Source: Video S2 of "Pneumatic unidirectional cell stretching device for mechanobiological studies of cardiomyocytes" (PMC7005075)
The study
The authors build a vacuum-driven device of transparent silicone (PDMS) that stretches a thin culture membrane along one axis. They test it with cardiomyocytes derived from human induced pluripotent stem cells, looking at strain, cell structure and suitability for microscopy.

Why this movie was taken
It is an example of live calcium imaging through the membrane of a device with a 5 mm stretching gap. Cells were loaded with the calcium dye Fura-2 AM (excited at 340 and 380 nm, emission recorded at 505 nm) and imaged at room temperature on an inverted microscope with a 20x air objective. No electrical pacing is described. Top: greyscale fluorescence image; the file does not say which excitation it shows. Bottom: a graph of ΔF/F0 against time, 0 to 30 s, drawn as the movie plays; the measured region is not marked. No scale bar. It is not stated whether the membrane moves during recording.

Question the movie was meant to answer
Can calcium signals be followed in living cardiomyocytes through the device membrane, and what do they look like over time?

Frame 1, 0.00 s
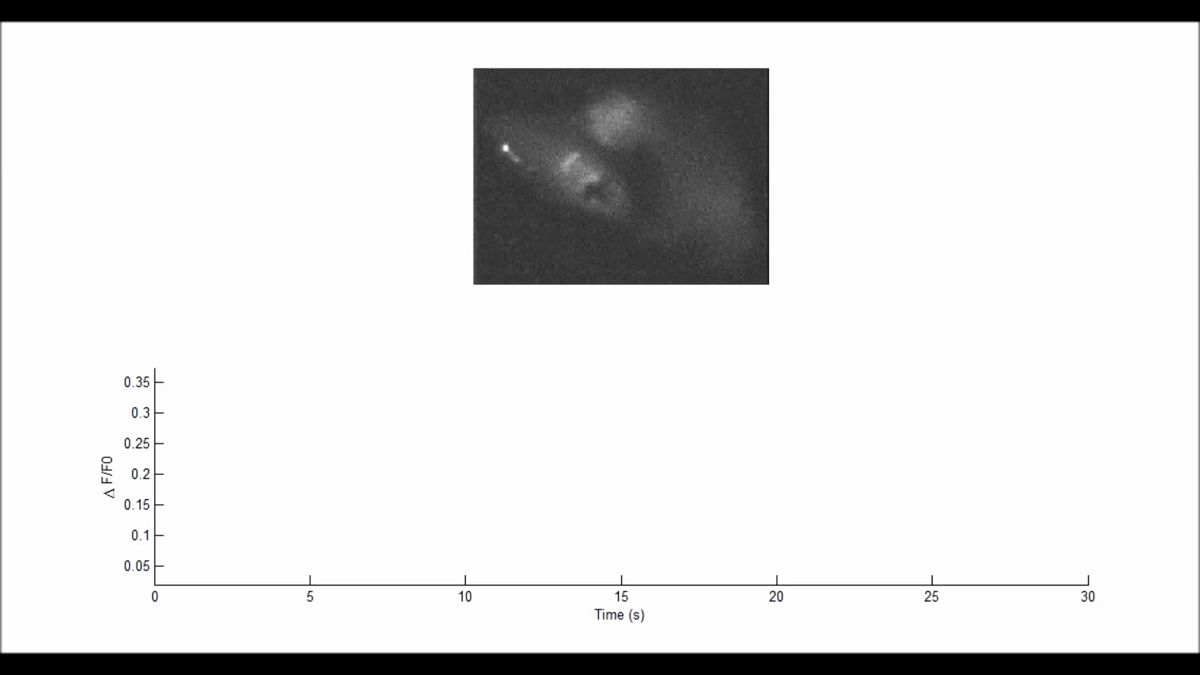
The system is a small group of human iPSC-derived cardiomyocytes on a silicone membrane, carrying Fura-2 in their cytoplasm. In other work, such cells are electrically immature and often fire without pacing: the membrane drifts to threshold, L-type channels admit calcium, and this triggers ryanodine receptors to release more from the sarcoplasmic reticulum. Calcium binds troponin and the cell contracts, then SERCA and the sodium-calcium exchanger clear it, more slowly at room temperature than at 37 °C. The recording asks whether these cycles can be read through the device. Fura-2 brightens with calcium when excited at 340 nm and dims at 380 nm, so the direction of change will depend on which excitation is shown.

One spindle-shaped cell has retained dye along its length, most strongly around its thick middle, where dark pockets probably mark vacuoles or other dye-excluding structures. The intense spot near its tapered end is probably dye trapped in an organelle or aggregate, not a local calcium release. A rounded neighbour and a diffuse glow beyond it are probably cells lying out of focus. Dye retention suggests intact membranes and active esterases, but with no trace yet drawn, this single frame cannot show whether the cell is resting or mid-transient.

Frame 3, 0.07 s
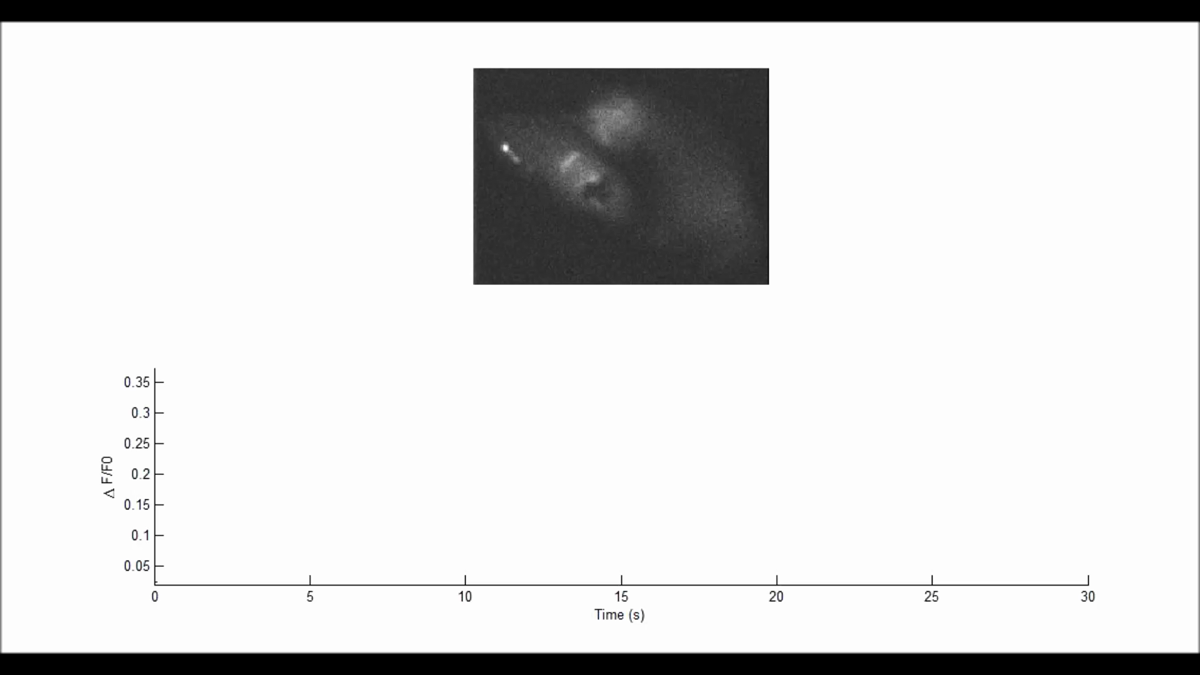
The cells show no resolvable calcium event or contraction over this interval. The image darkens slightly, but the cell-free background darkens along with the cells, so this is more likely a change in illumination or video encoding than calcium binding to Fura-2. A transient in the spindle-shaped cell should change its cytoplasm relative to the background, and no such change stands out.

The cell also keeps its length: the bright spot, the thick middle and the dark pockets hold their spacing, so there is no sign of myofilament shortening. The spot and its short tail stay fixed, which fits trapped dye better than a brief calcium spark, although 0.07 s is too short to exclude a longer-lasting local signal. In other work, the calcium upstroke in these cells takes roughly a hundred milliseconds or more at room temperature, so this step could miss a slow start. The trace has barely begun, leaving the phase of the cycle unknown.

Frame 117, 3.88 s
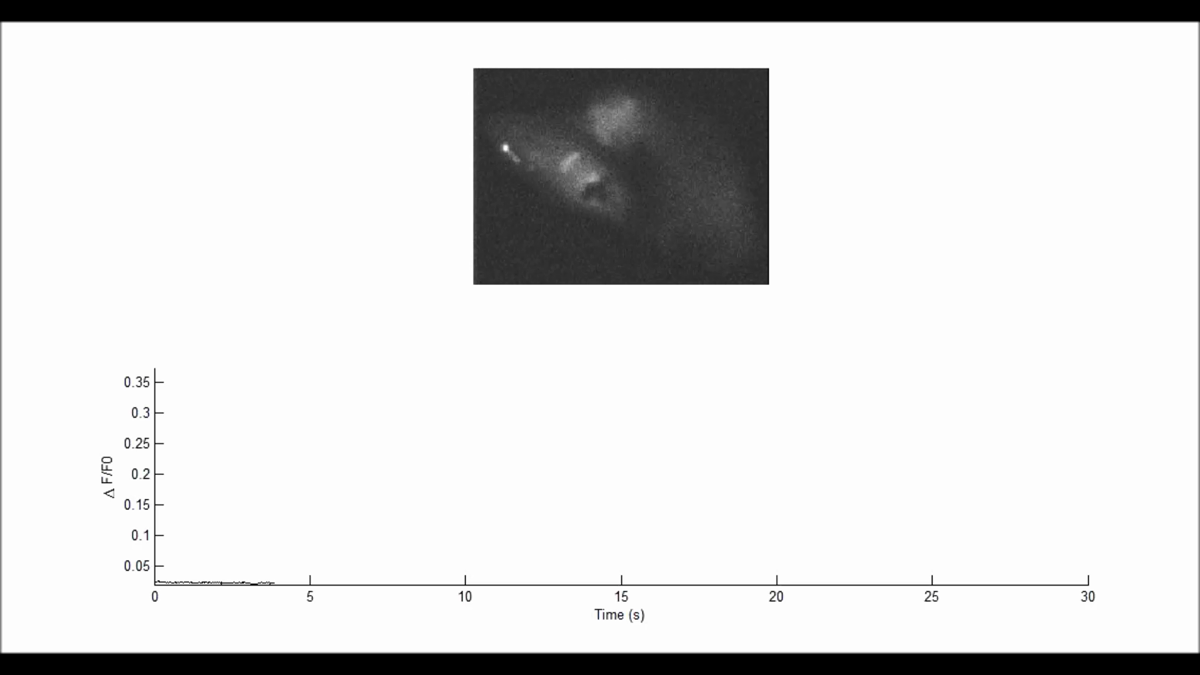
The group as a whole is at rest: for nearly 4 s the ΔF/F0 trace stays flat at about 0.02. The recording therefore seems to have begun in diastole, since a decaying transient would have left a slope.

The spindle-shaped cell is not silent, however. Small patches of its cytoplasm flash while the rest stays dim: one at the rim of the dye-excluding pocket near 1.0 s lasts about 0.3 s, and one near the tapered end at 2.87 s fades within about 0.15 s. About a dozen stand out, with no matching local dimmings, so noise is unlikely. They are probably local openings of ryanodine receptors on a loaded sarcoplasmic reticulum. In other iPSC-derived cardiomyocytes, sparks last about 30 ms and span about 2 µm (PMC3567046), so the longer flashes may join several release sites. None spreads into a wave, so SERCA and the sodium-calcium exchanger still keep average calcium low. The far region shows no flashes, but its blur could hide them.

The cell keeps its length. A pause this long could reflect pacemaker currents slowed by room temperature, or a quiet cell. The spot at the tapered end outlasts any flash, which supports trapped dye.

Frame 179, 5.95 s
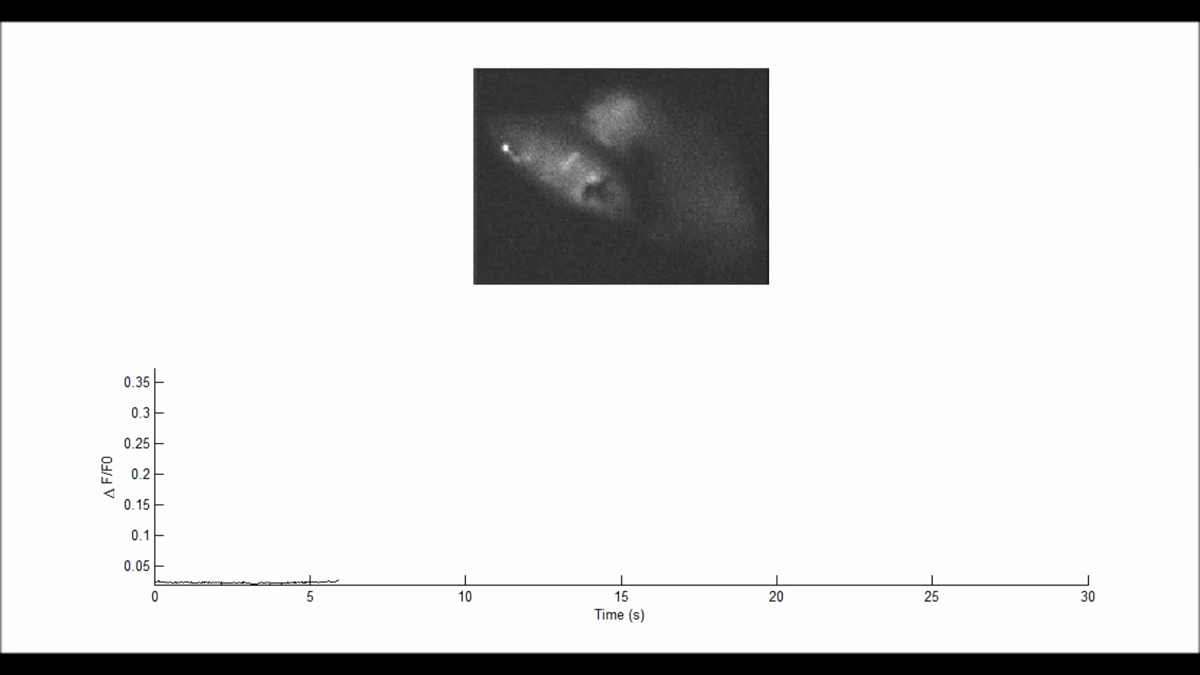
The spindle-shaped cell slowly raises its cytosolic calcium while still in diastole. Over roughly the last 2 s its tapered half brightens by about 40% above rest and its thick middle by about a quarter. The rounded neighbour rises by about a tenth, while the background stays level, so a lamp fluctuation is ruled out. The far region hardly changes, and the trace only creeps from about 0.023 to 0.027. If this is calcium, brightening fits 340 nm excitation.

The local flashes multiply at the same time, from about three per second to roughly ten per second near the end, and some return to earlier sites, such as the pocket rim at 4.74 s. Their calcium probably builds the slow rise as the store fills and ryanodine receptors open more often. In pacemaker cells, such late-diastolic releases drive inward current through the sodium-calcium exchanger and help the membrane reach threshold (PMC5562330). That could be happening here, but voltage is not recorded, and slow calcium entry during depolarisation could produce the same climb.

The shared rise in two cells fits electrical contact without proving it. The tail and the bar look altered because brighter cytoplasm surrounds them; no shortening is evident.

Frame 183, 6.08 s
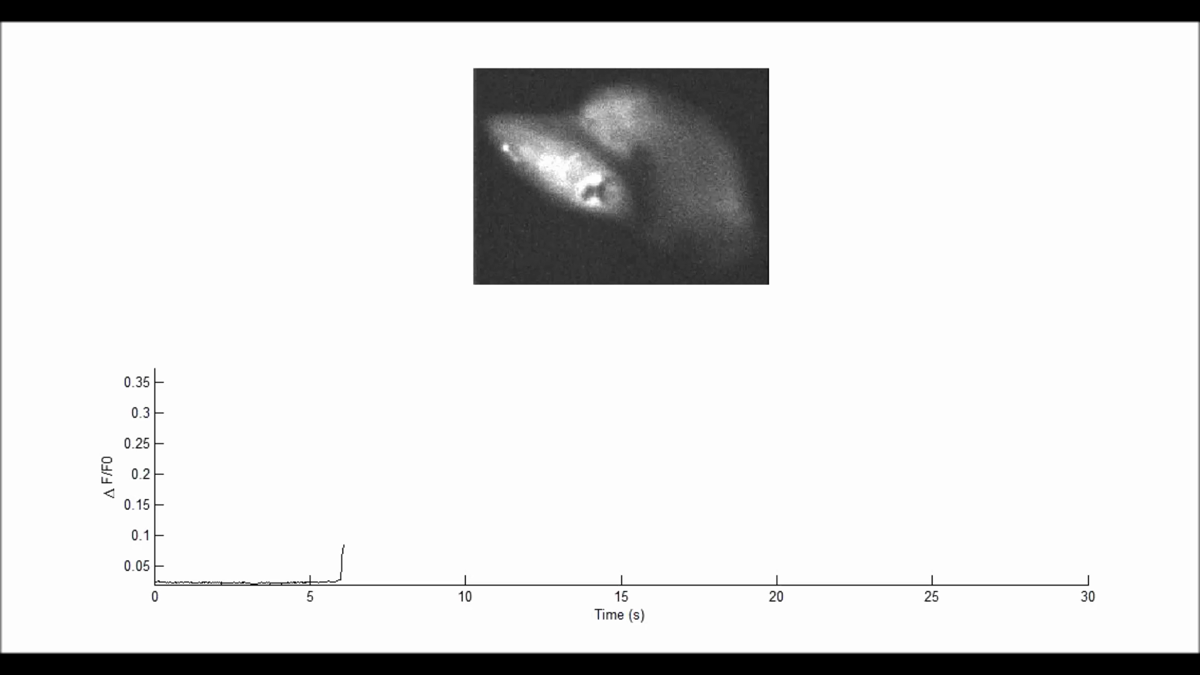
The whole group of cells is now in the upstroke of a calcium transient: ΔF/F0 climbs from just under 0.03 to about 0.09 in roughly 0.1 s and has not visibly peaked. Fura-2 brightens throughout the spindle-shaped cell while the background stays dark, ruling out a lamp change and favouring 340 nm excitation.

The rounded neighbour and the diffuse cell region beyond it jump within the same 0.07 s as the spindle cell. Diffusing calcium waves usually need much longer to cross even one cardiomyocyte, so the likeliest cause is an action potential spreading through gap junctions, with L-type entry triggering ryanodine receptors in each cell. The local flashes and slow rise that came before may have helped bring the membrane to threshold, but a wave growing out of one of them would have spread from its source, and none is seen. Which cell fired first cannot be resolved at this sampling.

The bright spot stays put. The dye-excluding pocket looks smaller and reshaped at once. Shortening normally lags calcium, so brighter surrounding cytoplasm encroaching on it optically is likelier than early contraction, though neither is excluded.

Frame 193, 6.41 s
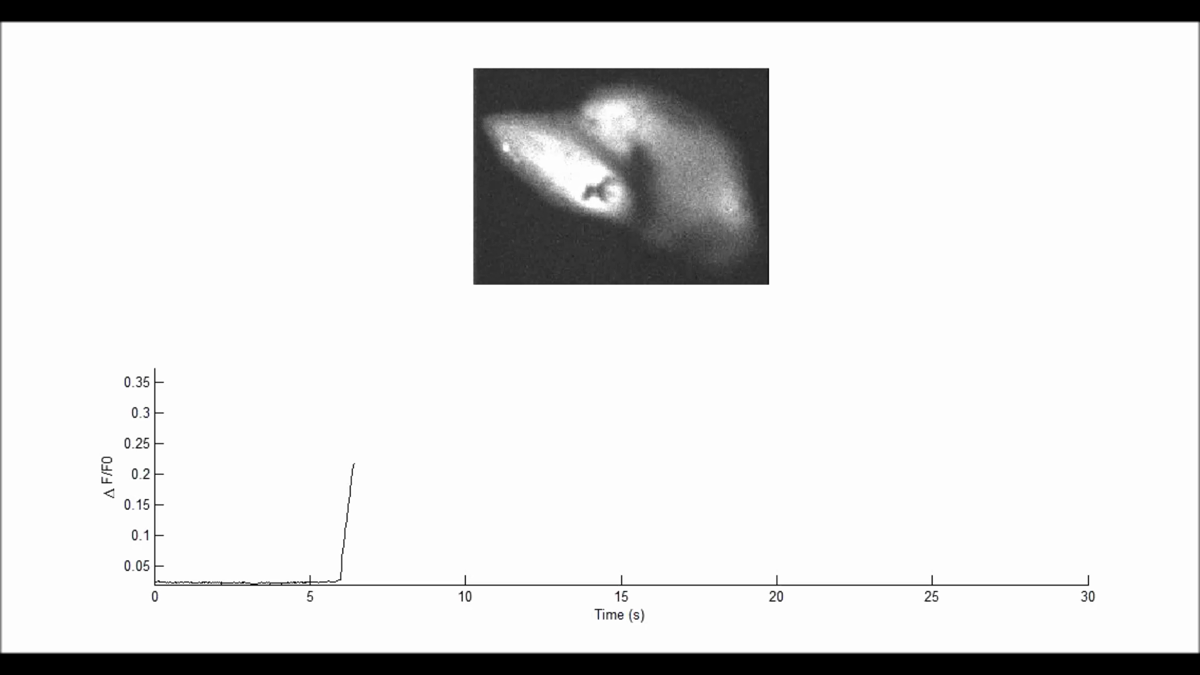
The cells are still adding calcium to their cytoplasm faster than they remove it: ΔF/F0 climbs from about 0.09 to 0.22 without a visible peak, so the upstroke has lasted at least 0.4 s. After the abrupt start, the rise is somewhat slower.

All regions started together but now rise at different speeds. The spindle-shaped cell's thick middle reached half of its recorded rise in about 0.1 s, its tapered half and the rounded neighbour's centre in about 0.2 s, and the body of the diffuse cell in about 0.3 s; that cell's lower end is still near a quarter. Thin edges, such as the tapered tip and the neighbour's outer rim, rise faster than several thicker regions. This fits L-type entry triggering release near the surface, with calcium then spreading into interiors that have few T-tubules, while release runs slowly at room temperature. The shared onset still favours a common action potential, although slow spread inside the diffuse cell may shape its later rise.

The bright spot stays put while the dye-excluding pocket shifts slightly away from it and changes shape. This could be local pull or glare from brighter cytoplasm; the cell does not visibly shorten as a whole.

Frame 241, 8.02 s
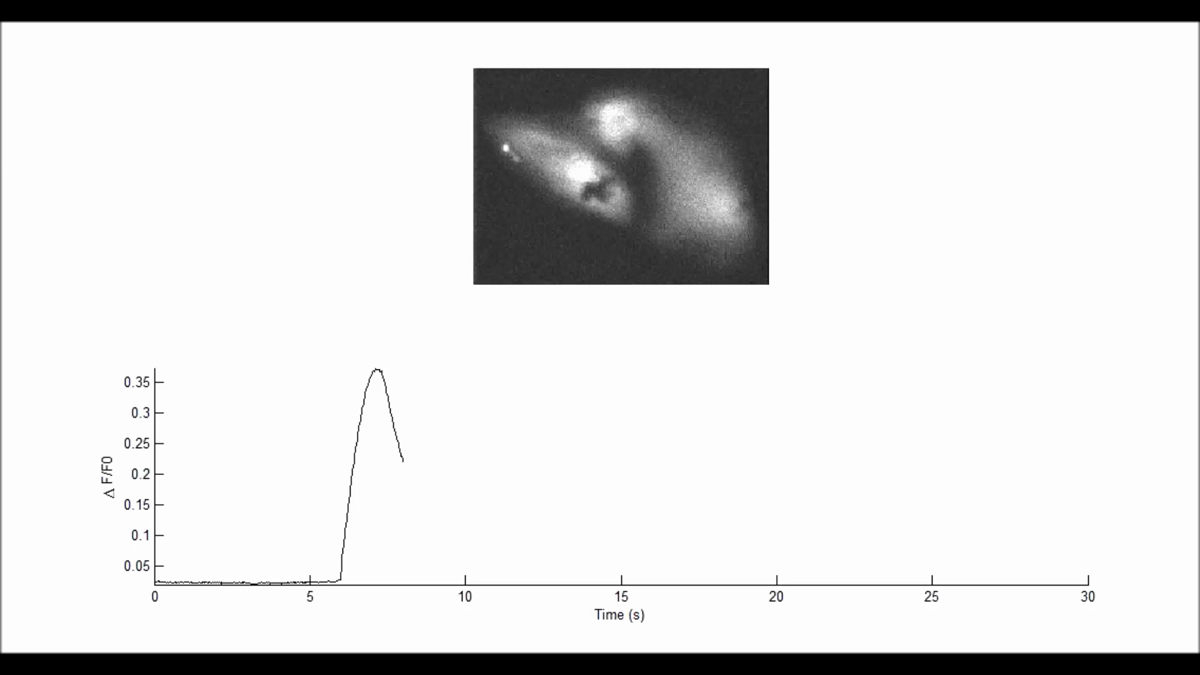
The cells pass from net calcium release to net removal. ΔF/F0 peaks near 0.37 at about 7.1 s, some 1.1 s after onset, then falls to just over 0.21 by 8.02 s. Release and L-type entry have probably waned, so SERCA and the sodium-calcium exchanger now outpace them. The rounded top is consistent with slow handling at room temperature and calcium buffering by Fura-2.

Recovery is uneven. The spindle-shaped cell dims first through its tapered half, leaving a bright patch beside the dye-excluding pocket. This may be the nucleus, where calcium typically falls more slowly because it must first diffuse out through the nuclear pores (PMC10046765), though thicker cytoplasm or more dye could also explain it. The diffuse cell beyond stays bright longer, and its lower part peaks later than the spindle cell's tapered tip.

At the same trace value as at 6.41 s, the spindle cell is dimmer and part of its neighbour brighter. The trace rises and falls most like the body of the diffuse cell, so it probably reports mainly that region and understates how fast the spindle cell cycles.

The pocket broadens again as the cytoplasm dims, favouring optical encroachment over contraction; no clear whole-cell shortening appears.

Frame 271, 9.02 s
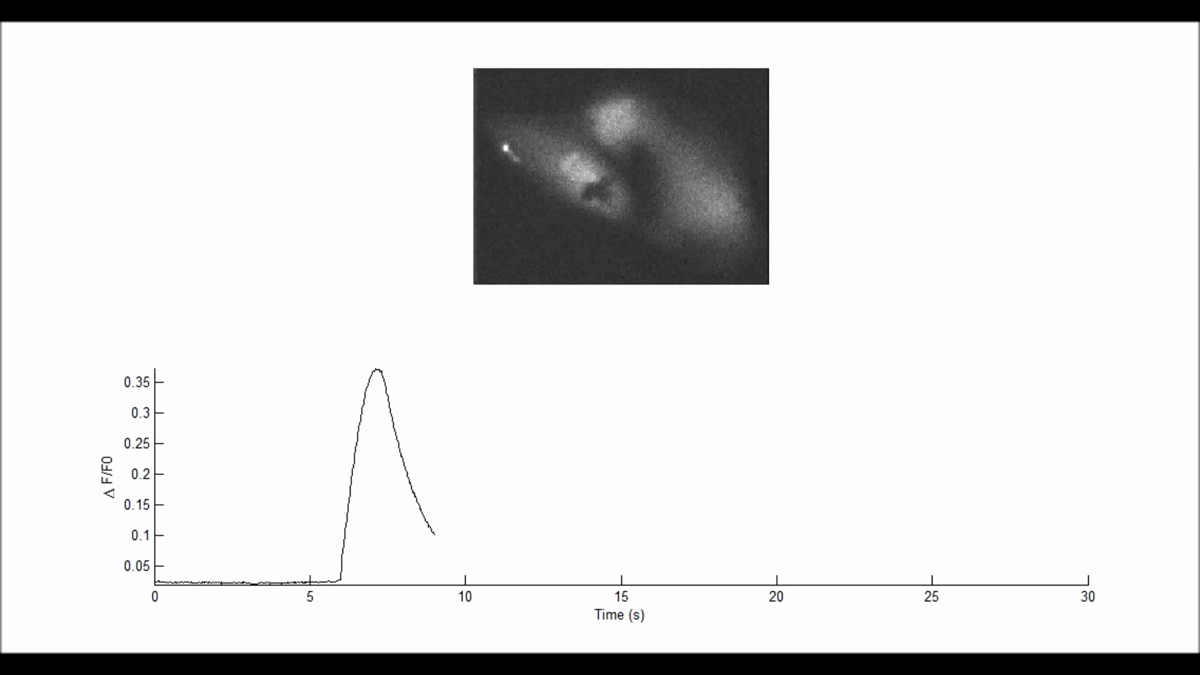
The cells are steadily returning calcium to stores and to the outside: ΔF/F0 falls from just over 0.21 to 0.10, still well above its resting 0.02. The excess above rest drops by a little under 40% in each half-second, so the fall is close to exponential, with a time constant near 1 s. That is what removal in proportion to the remaining calcium would produce, probably by SERCA with help from the sodium-calcium exchanger, with little continuing release. The trace cannot separate the two, and Fura-2's own calcium buffering also slows the fall.

One time constant does not fit every cell. The spindle-shaped cell's tapered half clears faster, at about 0.6 s, and the centre of the diffuse cell's far part more slowly.

All the cells dim smoothly, with no second release. In the spindle-shaped cell, the cytoplasm fades around a rounded, increasingly distinct patch beside the dye-excluding pocket. Its outline makes a nucleus more likely, though a thick or dye-rich region remains possible. The spot at the tapered end keeps its brightness while the cytoplasm falls, supporting trapped dye that does not follow cytosolic calcium. No clear lengthening accompanies the recovery, so mechanical relaxation remains undemonstrated.

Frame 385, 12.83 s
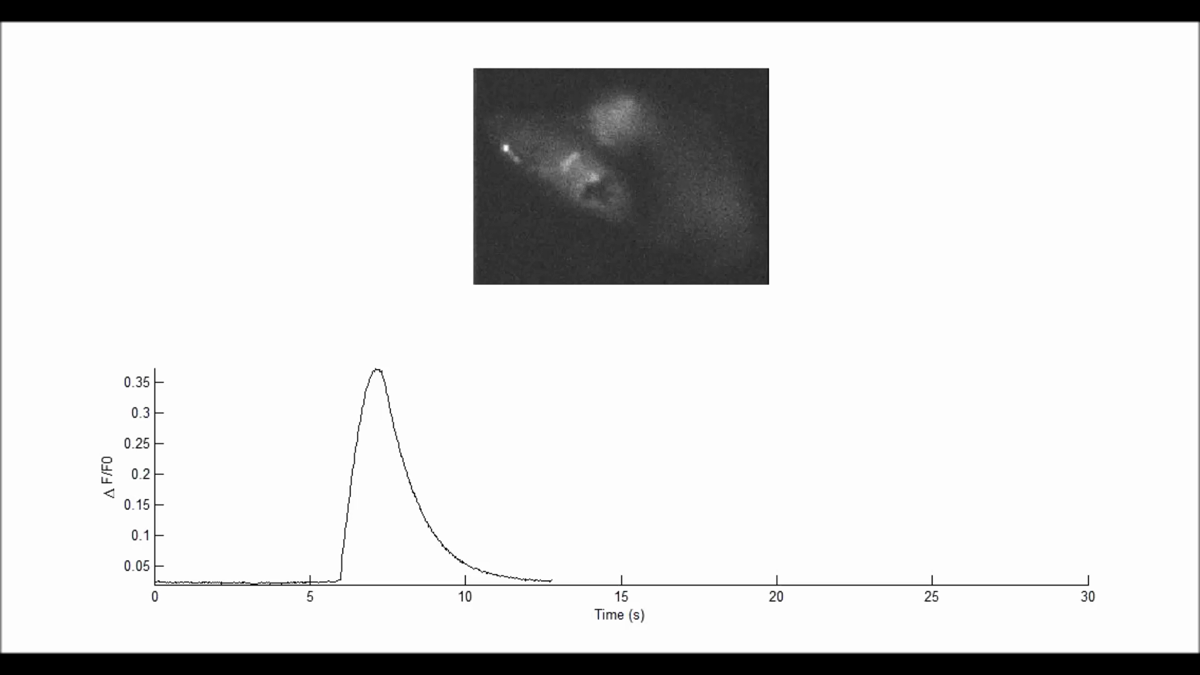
The cells have nearly completed one calcium cycle and are back close to diastole: ΔF/F0 falls from 0.10 to about 0.025, just above its resting 0.02. The excess keeps shrinking by a little over 40% every 0.6 s, so a single time constant of roughly 1.1 s describes most of the traced recovery. SERCA and the sodium-calcium exchanger have probably restored the balance between leak and removal. Returning so near the original baseline argues against a lasting calcium overload, substantial bleaching or dye loss.

The spindle-shaped cell begins to flash locally again, first near its tapered end at about 11.8 s and then several times after 12.3 s. Its store has probably refilled enough for small groups of ryanodine receptors to open by themselves, while the recovering cytoplasm keeps these releases from spreading.

The diffuse cell loses most of its glow, so much of its brightness was calcium-dependent. The rounded neighbour stays visible, perhaps because it is thicker or holds more dye. In the spindle cell, the rounded patch fades and uncovers a short bar and a bright rim beside the pocket. These probably mark dye in perinuclear organelles, with the fading patch still plausibly the nucleus. No second transient or clear change in cell length appears.

